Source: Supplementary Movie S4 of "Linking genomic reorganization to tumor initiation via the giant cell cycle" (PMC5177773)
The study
The authors treat human ovarian cancer cell lines with the microtubule drug paclitaxel (500 nM, overnight, 16-18 h), return them to regular medium, and follow the very large cells called polyploid giant cancer cells (PGCCs) by live fluorescence imaging, to learn what becomes of individual ones.

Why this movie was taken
It is one of a set of single-cell recordings of paclitaxel-treated Hey cells. The cell carries histone H2B fused to a red protein (mCherry; called RFP in the legend), marking chromatin and nuclei, and α-tubulin fused to EGFP (green), marking microtubules and any spindle. Overlap of the two looks yellow. Single panel, time-lapse fluorescence, one frame every 10 min for about 27.8 h. Scale bar 50 µm. No clock is printed. Recordings of this kind began on day 7 or day 19 after treatment; which applies here is not stated. The legend calls the cell both mononucleated and multinucleated.

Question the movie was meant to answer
Over about a day, what happens to the nuclei, the microtubules and the overall shape of a single paclitaxel-treated giant cell, and what is its fate?

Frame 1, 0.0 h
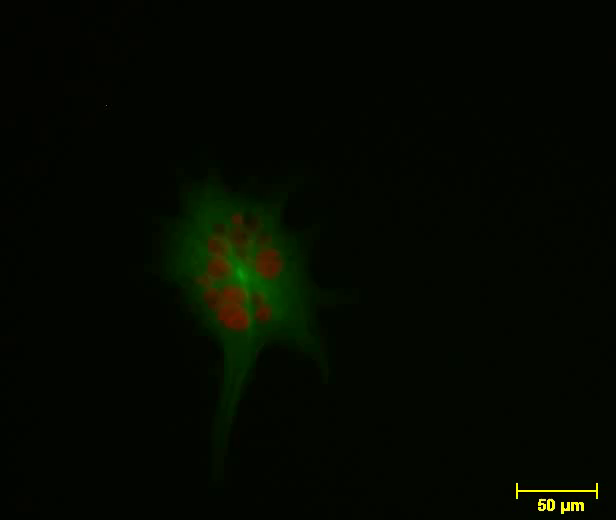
This giant cell is in interphase, spread and polarised, with its genome split among many separate nuclei. Paclitaxel binds β-tubulin and stabilises microtubules, so spindles cannot segregate chromosomes properly. In other work, such cells often slip out of mitosis without dividing, and nuclear envelopes re-form around scattered chromosome groups; repeated replication or failed cytokinesis can then raise ploidy further. That history probably produced this cell, though cell fusion could also contribute.

H2B marks roughly a dozen rounded chromatin bodies of very unequal size, from about 5 to 18 µm across, as expected from uneven chromosome partitioning. Their smooth outlines and lack of condensed chromosomes argue against mitosis. The nuclei ring a bright tubulin focus, probably clustered centrosomes acting as a microtubule-organising centre, and no spindle is visible. Fainter tubulin fills a body about 110 µm wide and runs as bundles into a tail some 80 µm long, while shorter pointed processes mark other likely adhesion sites. The cell is therefore attached, and its microtubules support an asymmetric shape despite the earlier drug.

The recording asks whether this cell stays in interphase, enters mitosis, fuses or fragments its nuclei, buds off daughters, or dies.

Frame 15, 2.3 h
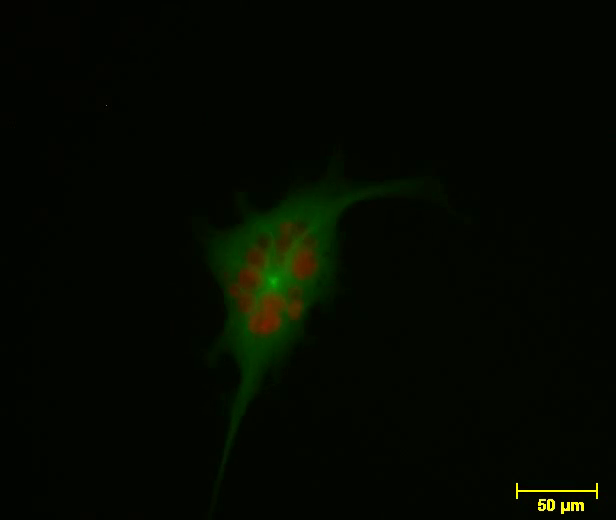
The giant cell is exploring its surroundings while staying in interphase: it sends out competing processes, keeps one and withdraws others. A process opposite the tail lengthens by 0.8 h and is still fully extended, thin and straight at 1.8 h. It then shortens by about 35 µm within ten minutes and is gone by 2.3 h, so it ends as a taut arm that loses its tip adhesion and recoils, not by slow withdrawal. The processes on the cell's flank also shorten. A neighbouring process appears briefly at 0.3 h, regrows from 1.2 h and is now about 80 µm long with a slightly flared tip. As it holds, the body narrows, the nuclei and tubulin focus shift some 15-20 µm toward it after 1.5 h, and the tail thins.

Actin-driven protrusion, adhesion and myosin contraction probably power this, though none is labelled. Tubulin bundles now run between the nuclei toward the surviving process, perhaps stabilising it. The nuclei keep their arrangement and move with the focus as one group, suggesting mechanical coupling. H2B shows no condensation and tubulin no spindle, so the retractions are not mitotic rounding.

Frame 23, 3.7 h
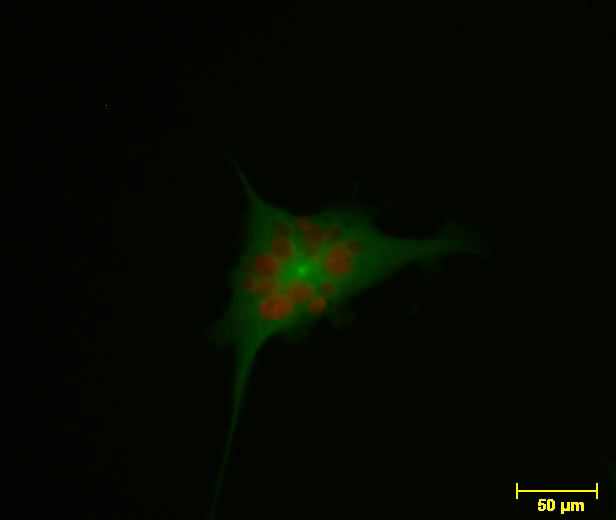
The giant cell is now pulling its body into the process it kept, and it braces itself with a third attachment. Until about 3.2 h that process is bent, with a forked end. Cytoplasm then fills its base, it swings and straightens, and by 3.7 h it ends in a ragged fan. The cell has probably released an adhesion at the bend while a farther tip held, though adhesions are unlabelled. Meanwhile a slender process grows from another corner by 2.8 h and persists, while the original tail stays anchored and its base narrows. The sharply concave edges between these three arms suggest actomyosin tension.

The tubulin focus moves nearly 20 µm toward the broadened process, over half of it after 3.2 h. The nuclei follow but are not a rigid group: their cluster, elongated along the tail, becomes rounder and wider as the body reshapes. Tubulin still radiates between them from a single focus, consistent with microtubules and motors holding them around it. The nuclei remain separate and uncondensed, with no sign of fusion or division.

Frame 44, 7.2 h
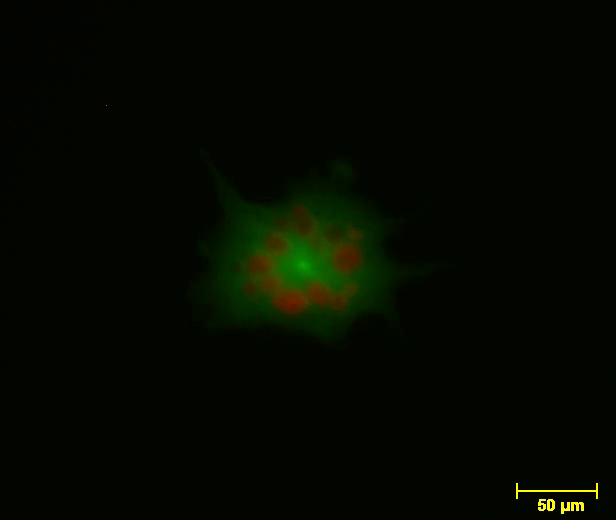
The giant cell gives up its polarity and becomes a roughly radial, still attached interphase cell. The broad process fails first: extended at 3.9 h, it collapses to a stub within ten minutes, so the pull into it seen earlier did not become sustained migration. The tail thins but stays long until 5.0 h, is a short stub at 5.2 h and is lost by 5.4 h. Such sudden losses point to adhesion release and actomyosin recoil. Short spiky processes come and go around the edge. The third attachment vanishes and returns more than once before holding from about 5.5 h, and from 6.7 h the body spreads again on the former tail side.

The tubulin focus follows this change in tension: it drifts about 10-13 µm toward the tail after the front is lost, then returns once the tail has gone. The nuclei form a more open ring around it. They are also growing: the largest is now about 19 µm across against 17 µm at the start, and total nuclear H2B signal has risen by roughly a third, in step with total tubulin. The cell is therefore still making protein and enlarging its nuclei, as in an interphase or endoreplicating cell, although H2B-mCherry does not measure DNA and some lamp drift is possible. The nuclei stay smooth and uncondensed around one focus, so this rounding is not mitotic, and nothing suggests death.

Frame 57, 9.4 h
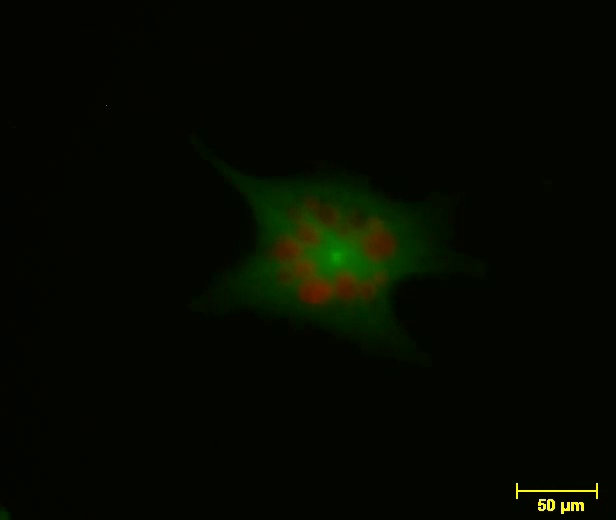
The giant cell is repolarising: it rebuilds a broad front and moves its nuclei toward it, so the radial state was a pause and not the start of division. From 7.5 h two neighbouring slender processes reach out on the side of the largest nucleus. They hold or regrow, and by 9.4 h cytoplasm fills the gap between them as a sheet, probably actin-driven spreading between adhesions.

The opposite edge draws inward, most clearly after 9.0 h. It becomes deeply concave between the persistent slender arm and a newly pointed corner, suggesting contraction between anchored points. A flank process present since 7.5 h disappears in that last step as the corners beside it lengthen.

The tubulin focus advances about 20 µm toward the sheet, over a third of it after 9.0 h. The nuclei travel with it, and their ring keeps its size and order, unlike in the earlier reshaping. This supports coupling through the microtubule array, although bulk cytoplasmic flow could carry both. H2B remains smooth and uncondensed, with no spindle.

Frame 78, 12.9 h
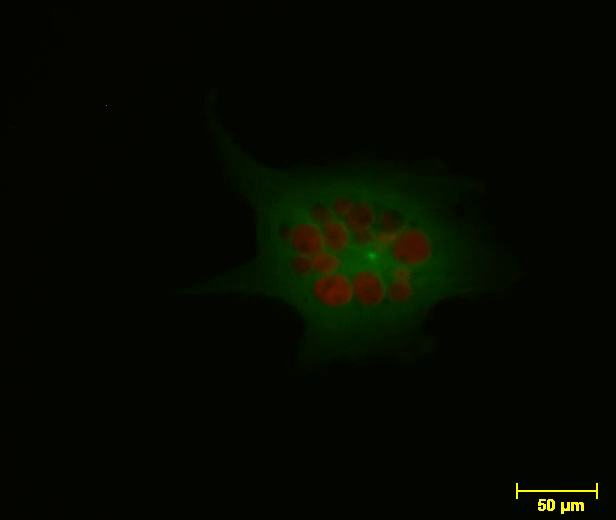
The giant cell now turns its repolarisation into net movement, spreading and flattening as it goes. Its first sheet falters, and the leading edge is slightly withdrawn and notched at 10.0-11.1 h. It then advances about 35 µm by 12.9 h as a broad lamella, probably actin-driven. Behind it, the slender arm stretches and the rear corner thins into a second anchored tail. A flank process that appears by 10.0 h becomes part of a broad lobe, probably adding another adhesive zone.

The tubulin focus ends about 22 µm forward, mostly after 11.1 h. The front nuclei keep pace but the rear ones lag, so the ring lengthens along the axis of movement and the focus lies nearer the front. The coupling is therefore elastic rather than rigid. From 11.1 h the ring also turns by roughly 10° in one sense while the nuclei keep their order. Central tubulin dims while its total over the cell stays almost unchanged, so tubulin is being spread out and not lost, as flattening predicts. The nuclei widen only slightly (0-8% for the largest), yet total nuclear H2B is now some 45% above the start, so much of their earlier enlargement was probably growth. Smooth H2B with dark, probably nucleolar, patches confirms interphase; the main nuclei remain separate, with no fusion or budding.

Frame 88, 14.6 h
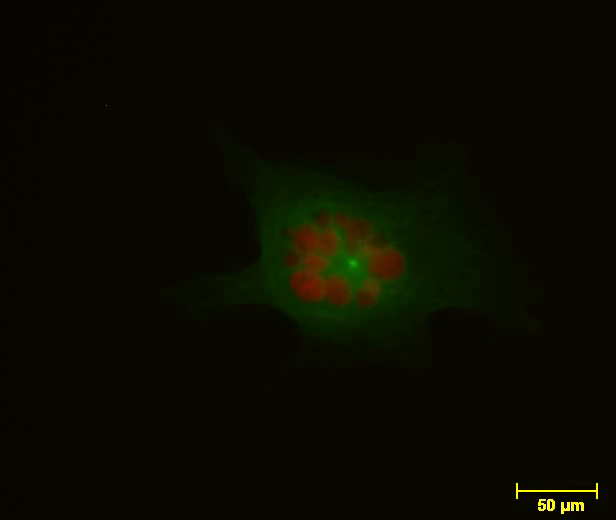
The giant cell uncouples its two ends: its front keeps spreading while its nuclei move back, so front advance alone does not position them. The lamella becomes a very thin sheet drawn into two separated corners, one on the flank by 14.6 h and one extending the former front edge about 20 µm. At the rear, the lower tail broadens into a blunt, cytoplasm-filled process, the other tail fades and seems to shorten, and the lobe on the flank partly withdraws. Probably the broadened tail now holds more adhesion and tension.

The tubulin focus stays put until about 13.7 h, then moves some 13 µm rearward, over half of it after 14.2 h. Nuclei at the front move 15-20 µm back while those at the far rear barely shift, so the stretched ring shortens by about a sixth. The ring also keeps turning in the sense begun in the previous interval, by nearly 20° more, so this is a recoil combined with a rotation. Elastic pull through the microtubule array, cortical contraction or unequal tension from the anchored arms could each supply the turning force. Crowded nuclei overlap more in projection, and softer focus at 14.6 h blurs their borders, so this is not evidence of fusion. H2B shows no condensation and tubulin still forms one focus, without a spindle.

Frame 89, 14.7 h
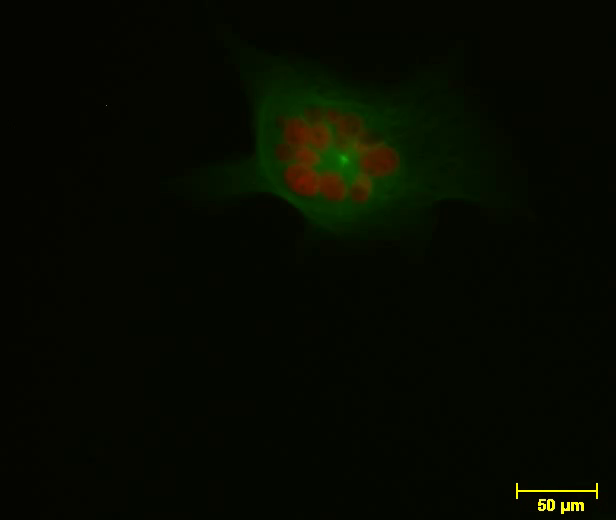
The giant cell barely changes over these ten minutes, and the jump of about 65 µm is not migration. Nuclei, tubulin focus, both concave edges and the anchored arms all shift together by nearly the same amount. A crawling cell would have to release and rebuild its adhesions and would deform, so the stage or field was almost certainly moved. This displacement should be left out of any estimate of motility.

The nuclear ring keeps its size and order, so the recoil seen earlier has at least paused. Sharper focus shows separate, smooth-edged nuclei with dark, probably nucleolar, patches, strengthening the view that their earlier overlap was crowding and not fusion. Tubulin also resolves into curved bundles following the rear margin outside the ring, while one focus remains among the nuclei. Probably long microtubules bend along the tense cell edge, an interphase arrangement with no spindle or chromatin condensation.

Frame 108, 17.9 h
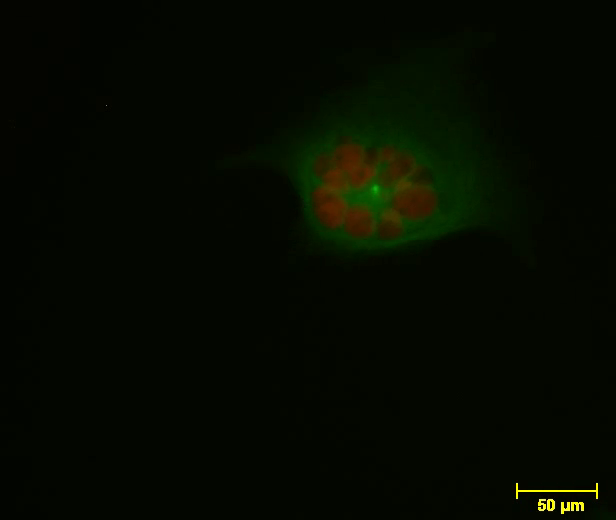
The giant cell resolves the tension between its two ends in favour of the front. The rearward recoil, which seemed paused, first continues: by 15.2 h the nuclei and tubulin focus move another 12 µm or so back while the arms stay nearly in place. The upper rear tail then withdraws by 16.4 h, the notch on the flank fills, and the nuclei creep forward. From 16.9 h the other tail, earlier broad and cytoplasm-filled, thins and shortens. In that last hour the focus advances about 20 µm, most of its net gain, as expected if rear adhesions weaken and myosin pulls the body forward, though neither is labelled.

The nuclear ring lengthens by about a tenth until 16.9 h, then shortens slightly as rear nuclei catch up, again suggesting elastic coupling. It also goes on rotating in the same sense, by roughly 15°, in two bouts: until about 16 h, while the nuclei are pulled rearward and start to return, and again after 17.3 h as the rear tail thins. A pause lies between them, so the turning tracks changes in the cell's anchoring. The front stays a thin sheet between widely spaced corners, and tubulin concentrates along the flank margin beside the nuclei. The nuclei remain separate and uncondensed around one focus, without a spindle, budding or signs of death.

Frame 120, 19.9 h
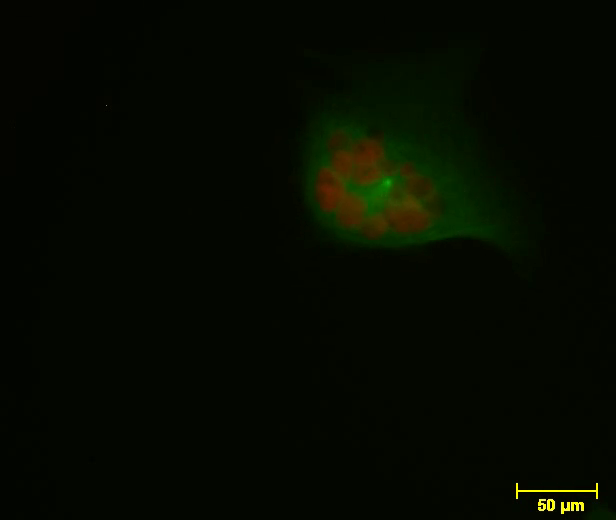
The giant cell releases its last rear tail but barely advances, and instead its nuclei speed up the group rotation under way since about 11 h. The thinning tail is gone by 18.3 h and the concave edge beside it rounds out, consistent with lost adhesion. The tubulin focus moves only about 8 µm toward the front, over half of it in that first step, so removing the rear anchor was not enough to drive sustained migration. The front sheet and the flank arm stay extended and probably balance each other.

The nuclei turn another 25° or so in two hours, about twice their earlier pace, bringing the total since 11.1 h to roughly 70°. Their order is kept, with some deformation of the ring. The focus becomes off-centre, near a gap in the ring, and tubulin fans from it toward the rear nuclei. In other cells dynein and actomyosin flow can rotate nuclei; either could act here. The faster turning as the tail is lost fits uneven tension from the remaining arms too. H2B remains in separate, uncondensed nuclei, and tubulin shows no spindle.

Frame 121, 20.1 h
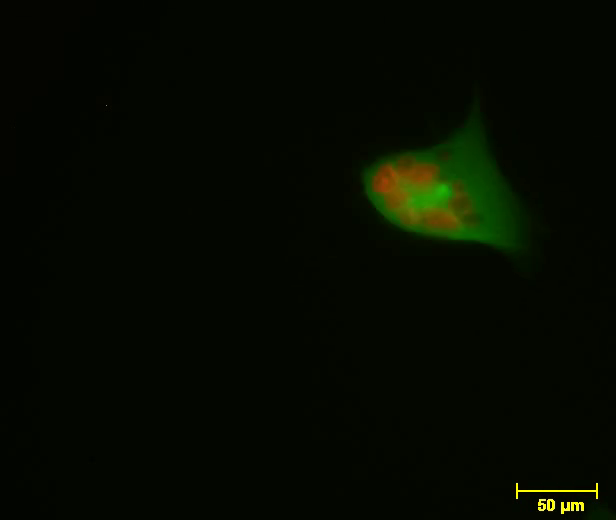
The giant cell abruptly contracts toward its front, ending the balance of arms described earlier. Within one ten-minute step the rear edge and tubulin focus jump about 35 µm forward, while the lower front corner stays in place. This is therefore a real cell movement, unlike the earlier field shift. The flank corner on the rear side is gone, and the other upper corner narrows to a spike. Probably the flank adhesion failed and stored actomyosin tension pulled the body toward the remaining anchors, though neither is labelled.

The thin sheet becomes a compact wedge in which tubulin is much brighter, consistent with cytoplasm piling up as the cell thickens, although a focus change may add to this. The nuclear ring shortens by roughly a tenth and flattens, and several nuclei look smaller in projection. The rearmost nucleus shows brighter, uneven H2B, which could be compression, folding or overlap; early condensation cannot be excluded. With two arms still attached and no spindle, this is not clearly mitotic rounding, nor does it establish death.

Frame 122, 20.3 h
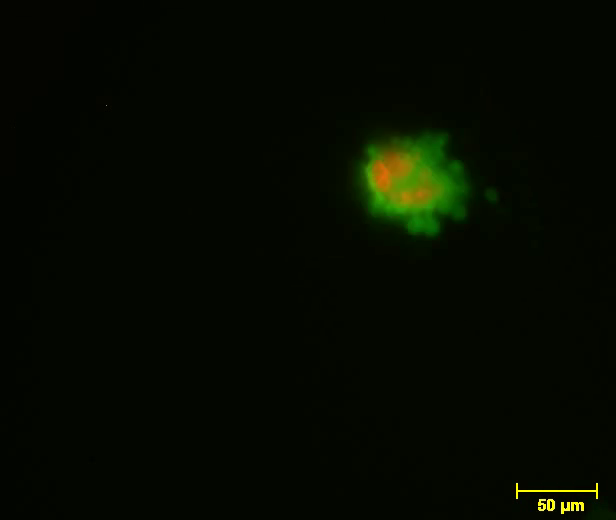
The giant cell loses its remaining arms and blebs violently over its whole edge, most likely entering the execution phase of apoptosis. Within ten minutes its front sheet and both corners collapse back toward a nearly stationary rear edge, leaving a body about 60 µm across, covered in rounded tubulin-containing lobes. In other apoptotic cells, caspase-activated ROCK1 drives myosin contraction that tears membrane from cortex, and cytoplasm inflates the blebs; none of this is labelled here. The contraction at 20.1 h now looks more like the start of this collapse than a migratory step.

The tubulin focus is no longer distinguishable, suggesting that the interphase array is breaking down, though thickening and blur could hide it. The nuclei crowd together, and several show brighter, more compact H2B, consistent with early chromatin condensation or with compression and overlap. A 6-7 µm piece without visible H2B lies where the sheet had been, probably a shed bleb or retraction remnant, not a daughter cell. Mitotic or detachment blebbing remains possible, but no spindle or chromosomes are visible.

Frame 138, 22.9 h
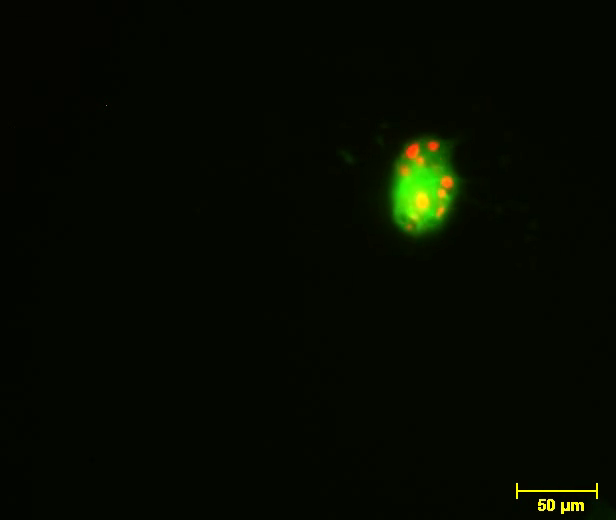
The giant cell is dying, most likely by apoptosis: its many nuclei break up and collapse into dense chromatin balls while the body shrinks without dividing. From 20.4 h blebbing carries H2B-bearing material into lobes at opposite ends. In other apoptotic cells, actomyosin force helps tear nuclei apart and ROCK activity is needed to move DNA into blebs (PMC8508646). Between 20.8 and 21.3 h the nuclei show bright rims, and by 21.4 h bright beads. By 21.6 h the blebs are gone, the surface is smooth and the chromatin lobes are being drawn back in, probably because cortical contraction is ending. The body then narrows to about 40 by 60 µm.

The beads next gather into fewer, larger balls: roughly 17-19 at 21.1-21.4 h become about 12-14 by 22.9 h, the largest growing from about 6 to 10 µm. One cluster rounds up into a single ball while the outline hardly changes, so some fragments probably coalesce, although crowding in projection adds to this. Rims, beads and balls make mitotic or detachment blebbing unlikely. Tubulin bundles radiate toward a chromatin lobe by 21.1 h and cross the body until about 22.4 h, so microtubules persist or have re-formed; in one form of apoptosis they depolymerise, then rebuild a network (PMC5713361). Total tubulin is unchanged since blebbing began, so its brightening reflects shrinkage, and gross rupture is unlikely. The faint fragments outside carry no visible H2B and are debris, not daughters.

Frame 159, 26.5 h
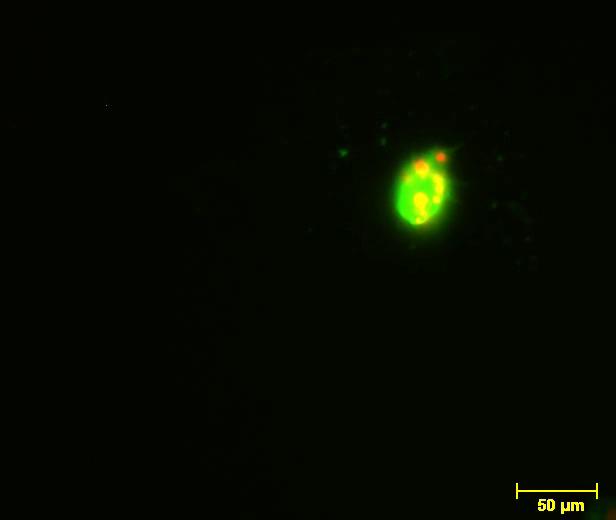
The giant cell finishes its collapse and then becomes almost inert, which supports death without division. It first narrows, mostly by 23.6 h. Between 24.1 and 24.8 h its dimmer, tubulin-poor end draws into the main mass. Together these steps cut the body's projected area by roughly a fifth since 22.9 h, and it changes little afterwards. In other apoptotic cells, ion and water loss causes such shrinkage, and residual cortical tension could add to it.

Small tubulin-free pockets, possibly vacuoles, disappear from the opposite end during the same step. Thin fibres left at one corner and flank are probably retraction fibres still holding the corpse down.

H2B stays in compact, rounded balls that crowd together but hardly move after 24.8 h, consistent with stable pyknosis. Their greater overlap with brighter tubulin reflects thickening and projection, not mixing. Total tubulin and H2B signals stay within about a tenth of their values at the onset of blebbing, although the brightest parts are saturated, so gross membrane rupture is unlikely; aggregated protein could also remain. No spindle, chromatin-bearing daughter or separated apoptotic body appears.

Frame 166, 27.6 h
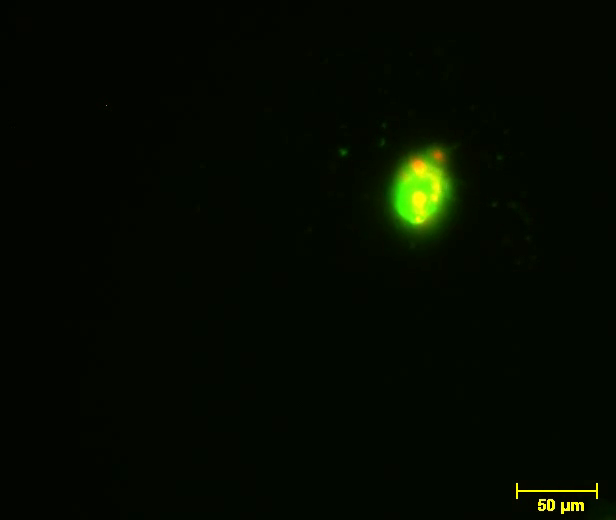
The giant cell stays inert through the end of this recording, consistent with a dead multinucleated cell that never divided. Over the last hour its outline shifts by only 1-2 µm, and the H2B balls keep their number and order, so the chromatin neither decondenses nor separates further. Living cytoplasm would normally keep remodelling, as this cell did in its first 20 h.

The one gradual change is at the corner held by a retraction fibre and along the adjoining flank, where the H2B balls become softer and the corner one dims. The substrate debris stays sharp, so the corpse probably tilts or lifts slightly there as its attachment weakens; loss or bleaching of H2B-mCherry could also contribute. Tubulin remains bright, so gross leakage is still not evident. With no caspase or membrane-integrity marker, apoptosis remains an inference from the order of events: collapse, blebbing, chromatin compaction, shrinkage, then stillness.

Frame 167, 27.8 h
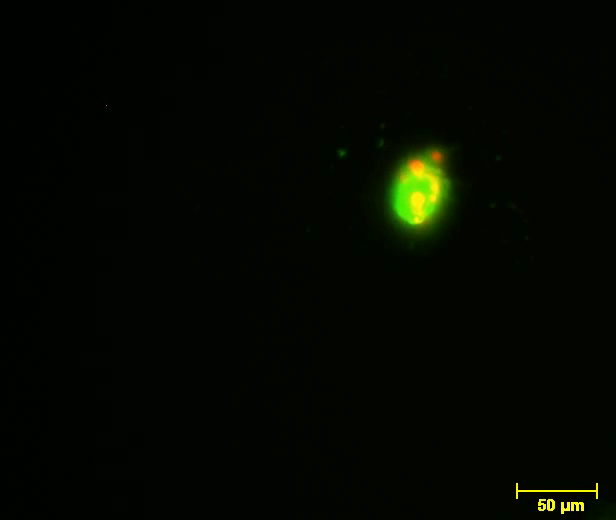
The giant cell's remains do not visibly change in this last step, as expected of a corpse with no active cytoskeletal remodelling. Its 1 µm shift is shared by the substrate debris, so it is field drift and not movement. The H2B balls keep their arrangement and tubulin is still retained, with no sign of chromatin decondensing or of a spindle forming.

The H2B ball at the corner looks marginally crisper but holds the same total signal as ten minutes earlier and has not regained its earlier brightness. H2B over the whole corpse has not fallen, which favours tilt or focus over loss of H2B as the cause of its dimming.

Over the recording, this cell stayed in interphase and kept reshaping itself for about 20 h, with many separate nuclei around one tubulin focus. Its nuclei enlarged, and from about 11 h they turned together around the focus. It then collapsed within tens of minutes and condensed its chromatin over the next few hours. It produced no visible daughters, so its most likely fate is apoptosis directly from interphase. One cell cannot show how common this outcome is, or whether paclitaxel damage or the imaging itself triggered it.

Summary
This giant cell partitions its genome among about a dozen unequal nuclei, arranged around one microtubule focus, probably clustered centrosomes. For about 20 h it stays in interphase, grows and remodels. It tests processes (0-3.7 h), loses polarity as its arms snap back (4.0-5.4 h), rebuilds a front (9.4 h) and spreads forward (12.9 h). Its nuclei then recoil (14.6-15.2 h) and move forward again as rear adhesions probably fail (17.9 h). Meanwhile the largest nucleus widens from about 17 to 21 µm by 9.4 h, total nuclear H2B signal rises some 45% by about 12 h and then levels off, and from 11.1 h the nuclei turn together by roughly 70°. Actomyosin and adhesions probably supply the force, while microtubules appear to couple the nuclei elastically to the focus. The 14.7 h jump is a field shift.

By 19.9 h the last rear tail is gone. The cell contracts abruptly at 20.1 h and blebs over its whole edge at 20.3 h. Chromatin moves into lobes (20.4 h), forms rims and beads (20.8-21.4 h), and gathers into fewer dense balls by 22.9 h. Blebs are gone by 21.6 h, and the body's projected area falls by roughly 30% between then and 24.8 h. It then stays nearly inert until 27.8 h.

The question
The movie answers the question clearly for shape and division, and partly for the mode of death. The nuclei stay separate and uncondensed through 19.9 h, around one tubulin focus with no spindle (0.0, 9.4, 17.9 h). They enlarge without dividing or budding, which is compatible with an endocycle, but H2B-mCherry reports histone and not DNA content, and total tubulin rises in parallel, so general growth would look the same. The cell is multinucleated; I saw no mononucleated stage. Its shape changes from spread and polarised, through repeated remodelling, to sudden collapse and blebbing (20.1-20.3 h). Chromatin balls, a shrunken body and stillness follow (22.9-27.8 h). It produces no visible daughters. Its fate is death, most likely apoptosis from interphase, but no caspase or membrane-integrity marker confirms this, and phototoxicity or late paclitaxel damage cannot be separated.

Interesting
First, one tubulin focus persists among many nuclei, and the nuclear ring stretches, recoils and, from 11.1 h, rotates around it in one sense, fastest as the last tail is lost. Clustered centrosomes and motors may hold the nuclei together, and uneven pull from the arms may turn them. I am confident of the focus and the rotation, moderately confident of the coupling. Centrin and pericentrin staining would count centrosomes; dynein inhibition, or laser cutting of one arm or of the focus, would test the source of the torque.

Second, arm loss and contraction precede clear chromatin compaction, and the chromatin passes through rims and beads before merging into balls. Adhesion failure could trigger death, or caspases could already be driving the contraction. The order is fairly clear, the cause is not. A live caspase reporter with paxillin imaging, with and without caspase or ROCK inhibitors, would separate these.

Third, tubulin bundles radiate and cross the body at 21.1-22.4 h, during late blebbing and after it, and total tubulin signal is nearly unchanged to the end. An apoptotic microtubule network, thought to preserve the membrane in other dying cells (PMC5713361), may do so here, or residual paclitaxel may stabilise old microtubules. I am only moderately sure. EB3 imaging would detect new growth; nocodazole with a membrane-impermeant dye would test protection.

